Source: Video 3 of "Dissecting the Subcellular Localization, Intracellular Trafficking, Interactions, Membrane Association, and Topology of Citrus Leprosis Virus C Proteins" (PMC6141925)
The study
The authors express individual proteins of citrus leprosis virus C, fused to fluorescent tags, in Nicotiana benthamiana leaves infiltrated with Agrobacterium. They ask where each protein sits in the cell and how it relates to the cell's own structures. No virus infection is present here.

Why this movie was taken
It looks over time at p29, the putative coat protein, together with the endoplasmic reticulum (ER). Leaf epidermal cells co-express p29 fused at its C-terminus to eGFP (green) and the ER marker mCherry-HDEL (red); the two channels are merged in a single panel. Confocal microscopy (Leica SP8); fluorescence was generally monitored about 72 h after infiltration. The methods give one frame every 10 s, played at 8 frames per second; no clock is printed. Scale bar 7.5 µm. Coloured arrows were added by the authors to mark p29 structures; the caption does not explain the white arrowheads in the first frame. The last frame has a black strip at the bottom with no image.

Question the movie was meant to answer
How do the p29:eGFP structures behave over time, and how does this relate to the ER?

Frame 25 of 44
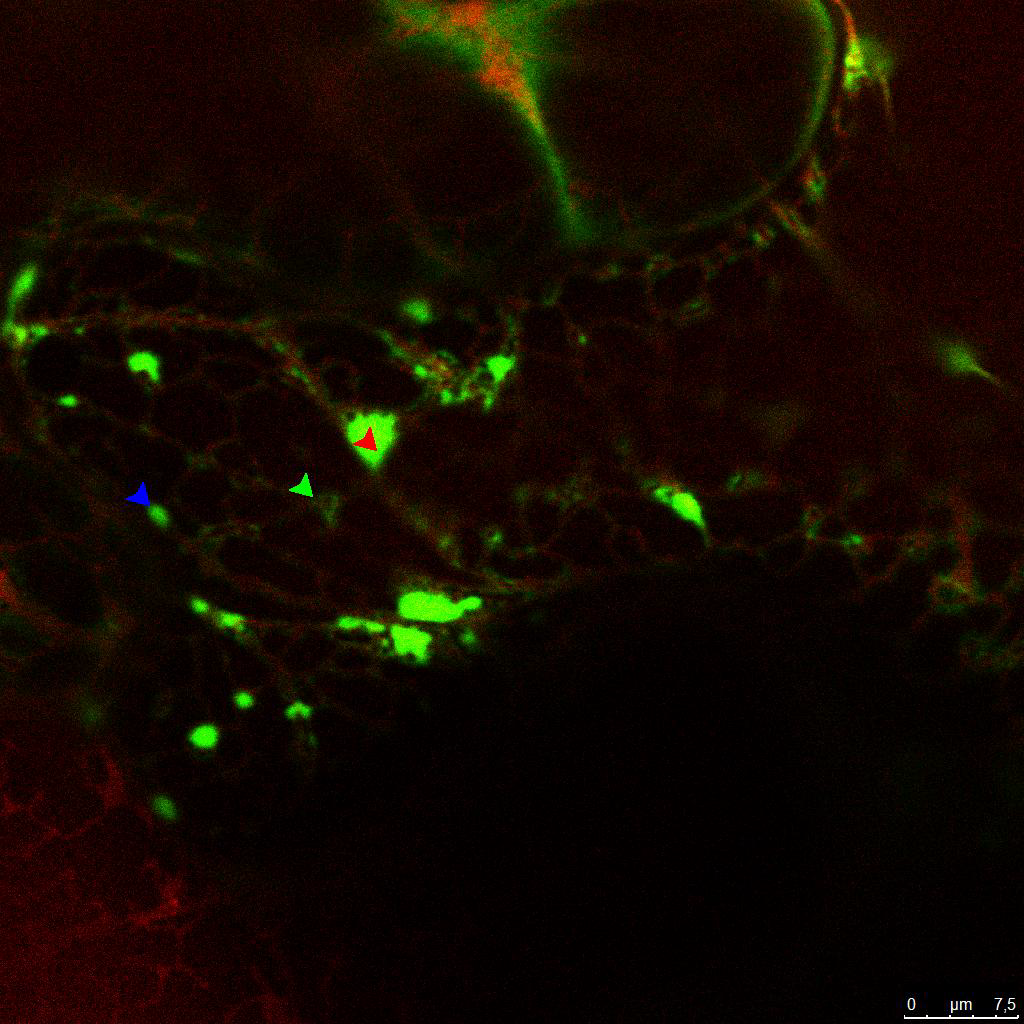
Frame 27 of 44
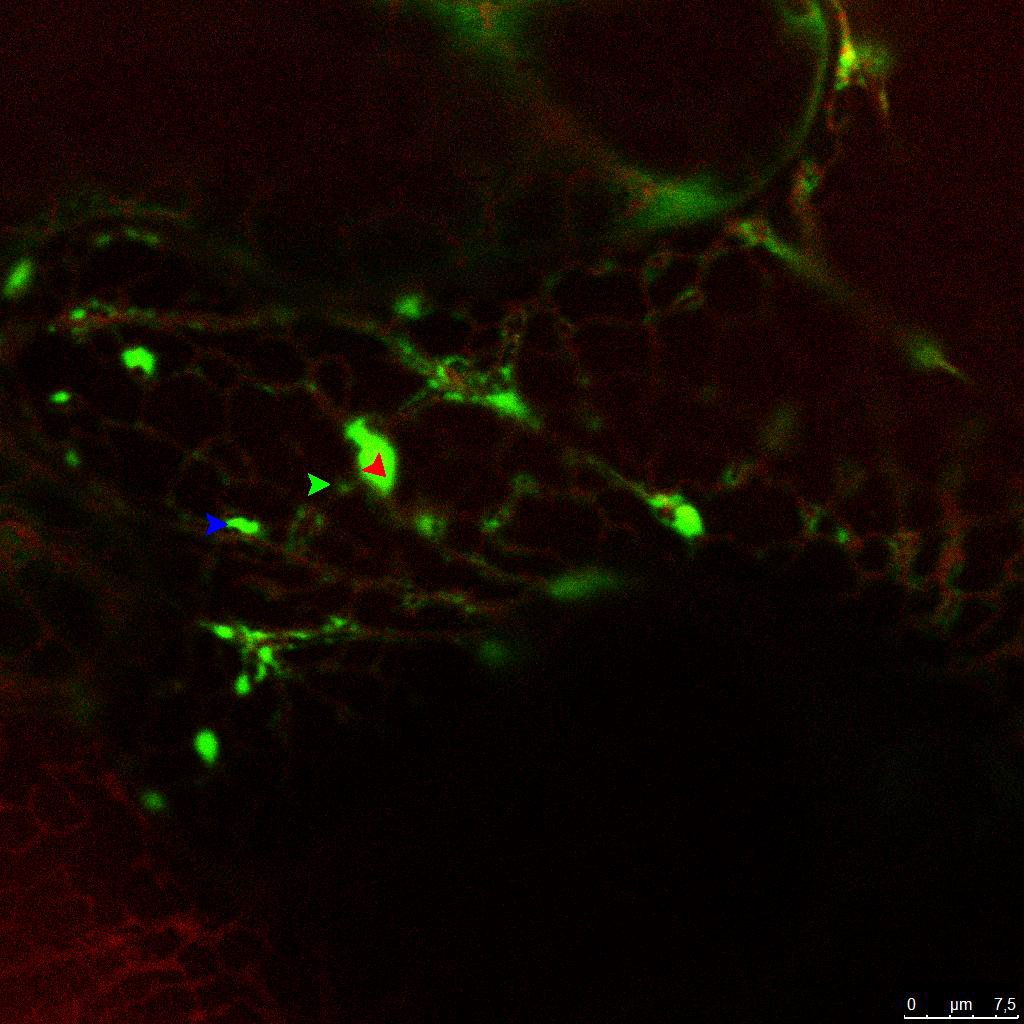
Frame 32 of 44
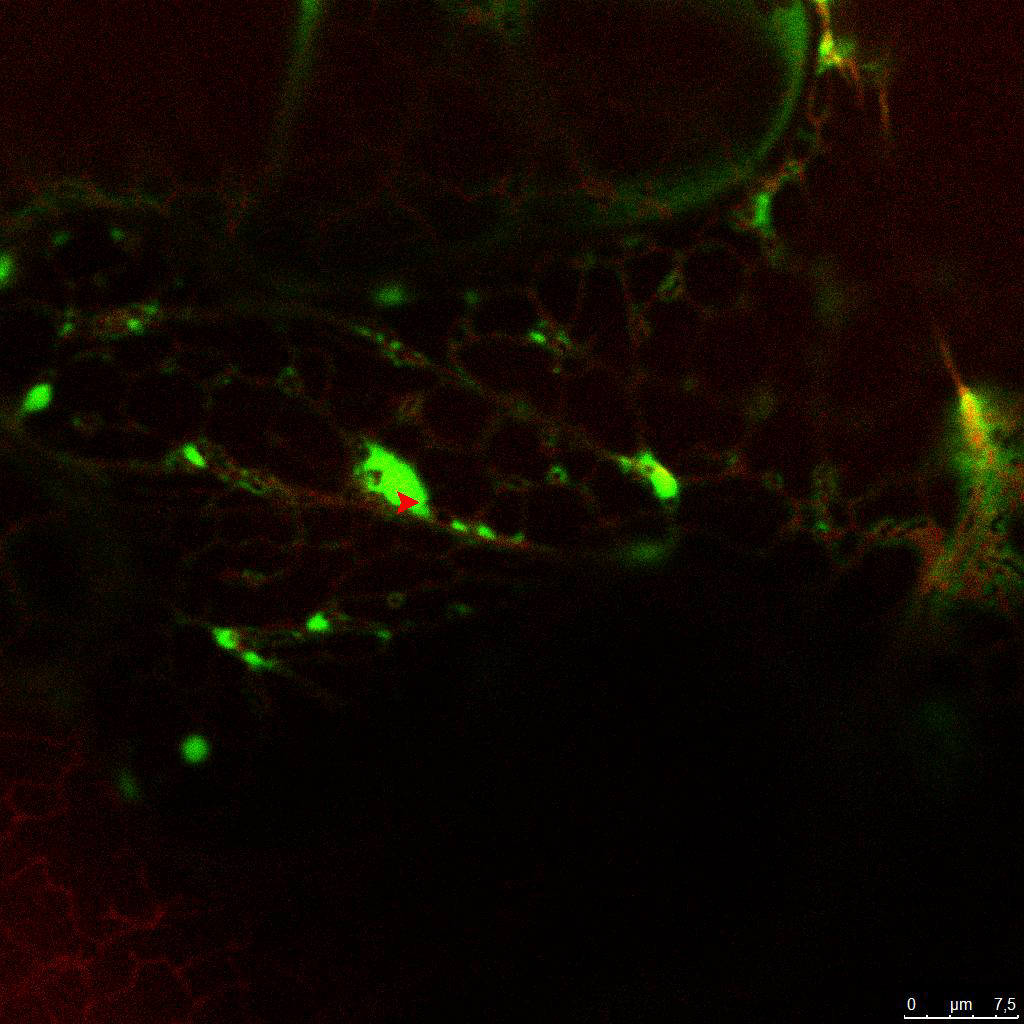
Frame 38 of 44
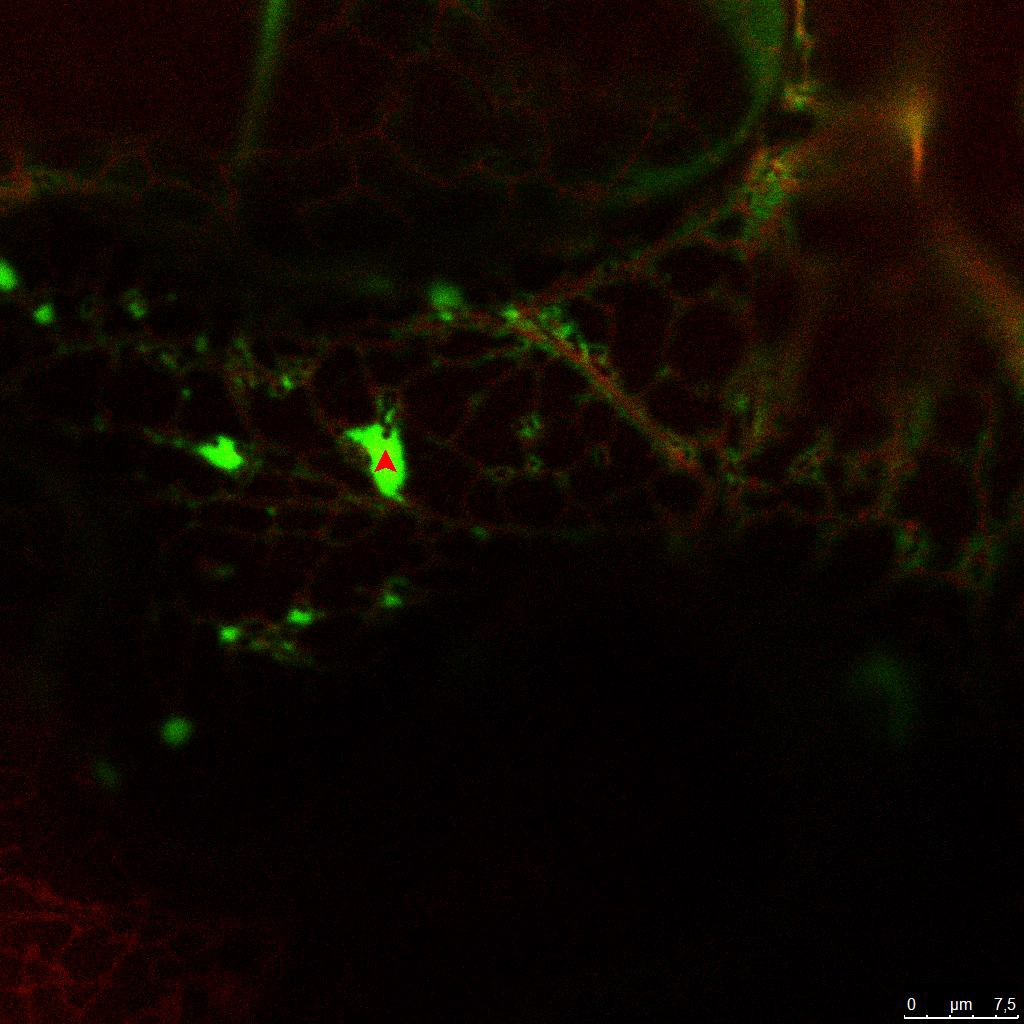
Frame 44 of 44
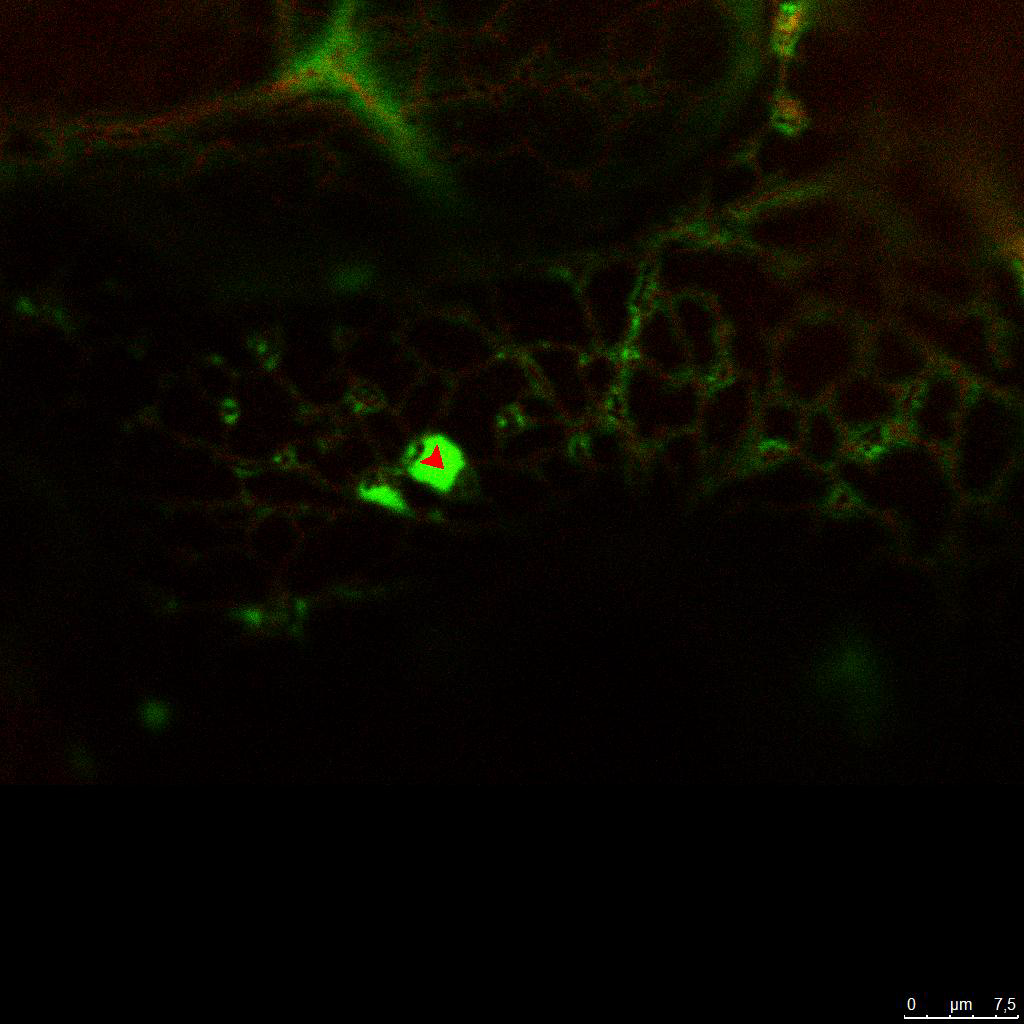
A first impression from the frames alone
Many small p29 rings of similar size with dark centres, prominent late in the movie. Seen: ring-like p29 structures of roughly 1 µm sit on ER tubules and junctions. Some hold their place beside the mass for tens of seconds, and their centres lack both markers. A few rings exist early, but they are more conspicuous after frame 34. Inference: the similar size suggests p29 coating or surrounding an unlabelled organelle or vesicle (Golgi, mitochondrion, peroxisome, lipid droplet) rather than random aggregation. p29-lined small ER loops are the main alternative.

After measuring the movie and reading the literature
Hollow rings of viral coat protein on ER
In one movie of leaf cells making the coat protein of citrus leprosis virus, some of the protein appears as small hollow rings about 1.3 micrometres wide on the endoplasmic reticulum, which may outline ordinary unlabelled organelles, but what is inside the rings was not tested.

What would decide this finding, a marker inside the rings, does not exist in the material. What is seen is narrower: in one field of one movie, the viral coat protein p29 forms small hollow rings on the ER. In frames 34-43 there are 78 filtered detections, in 52 linked tracks, with a median rim-to-rim diameter of 1.27 µm and green centres at 0.28 of the rim. They are plain by eye.

Two parts of the first description need trimming. Rings that hold their place are a minority: 6 of 52 tracks have three or more detections, the longest running from frame 35 to 43, and 46 have one or two. And the centres are poor in green but not clearly empty of red: mean red is 23.2 in the centre, 28.7 at the rim and 20.7 outside, and in 16-31% of rings red is not higher at the rim than in the centre.

The late prominence holds in the images. Rings per area of green mesh rise from 0.12 to 0.88, although rings of the same size are present from the start. The last step comes with a jump of green that the neighbouring cell does not share, so uniform gain is excluded, but focus and streaming are not.

Does similar size point to an organelle? No. The detector window narrows sizes, and small ER loops give nearly the same median, 1.32 µm, also in movie S4 where p29 is absent. The same detector even gives more green hits per frame in S4 (21.2) than late in this movie (12.7), and the shuffle null failed. The better hint is shape: paired green walls around elongated dark rods in frames 40 and 42, seen by eye and not counted. Together with known ER cages around single mitochondria and peroxisomes (PMC8990311), and with p29 being membrane-bound and facing the cytosol, this makes organelles in ER pockets the best reading, at about even odds. Plain ER loops coated with p29 are close behind. Golgi is unlikely from Figure 4f. Red at the rims could partly be bleed-through, which was not settled.

The passages read in the paper do not mention p29 rings, but its Figure 3b shows several, with matching ER loops. Movie S1 cannot test them: its p29 rings are about 4 µm wide and probably something else. What is left as new is a measured description of an unremarked pattern. Its cause is open, and its geometry is already familiar from plant ER.

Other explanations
1. Ordinary small ER loops coated with p29, with only cytosol inside: about 33%. For: red is on average higher at the rim than in the centre in 69-84% of rings; ER loops of this size exist without p29 in S4, and a few by eye in the S3 lower-left cell, which has almost no green (frame 1 only). Against: rod-shaped cavities, and single rings with red beside rather than on the rim (frames 36-38). Not excluded.
2. Hollow p29 assemblies or p29-made vesicles: about 10%. For: some rings carry a bright dot or a dot in the centre. Against: rod-shaped cavities.
3. Golgi in the centre: about 3%. Against: p29 did not overlap the Golgi marker, PCC 0.01, Figure 4f. A ring around an object could also give low correlation, so not fully excluded.
4. Artefact of compression or detector: about 4%. Against: rims far below saturation, some rings seen in successive frames, and rings in the published still. The lack of a valid null counts for it.
The late rise has its own rival, a change of focus or streaming, which is not excluded.

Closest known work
Nearest, opened: PMC6141925 (source). Same protein and marker; rings visible in Figure 3b but unnamed; p24 spheres lined by protein contain ER marker.
PMC8990311 (opened, passages): ER cages around individual mitochondria, peroxisomes and plastids; same geometry, no viral protein.
PMC7922530 (opened, passages): p29 of the related CiLV-C2 is peripherally membrane-bound with both ends in the cytosol; no ring found in the passages returned.
PMC3721060 and PMC4713473: abstract openings only, ER-peroxisome closeness and mitochondrial outer-membrane vesicles, no virus.
Left as new: only the measured description of the p29 rings (size, dark green centre, more of them late in this movie).

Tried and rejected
Size match as proof of an organelle: rejected (ER loops match). Uniform gain change at frame 39: rejected. Movie S1 rings as the same objects: rejected, about three times larger; identity unknown. Pixel-shuffle null: failed. Bleed-through as sole cause of red at rims: unsettled. First ring script gave no output. Not run: brightness-matched control for bleed-through, radius of red against green ring by ring, axis ratio on synthetic round rings, a blind hand count of rings and rods. Cannot be run here: organelle markers, depth stacks, electron microscopy.
Narrowed since the first draft: 'no clean green rings in S4' was an eye judgement and the detector count goes the other way.

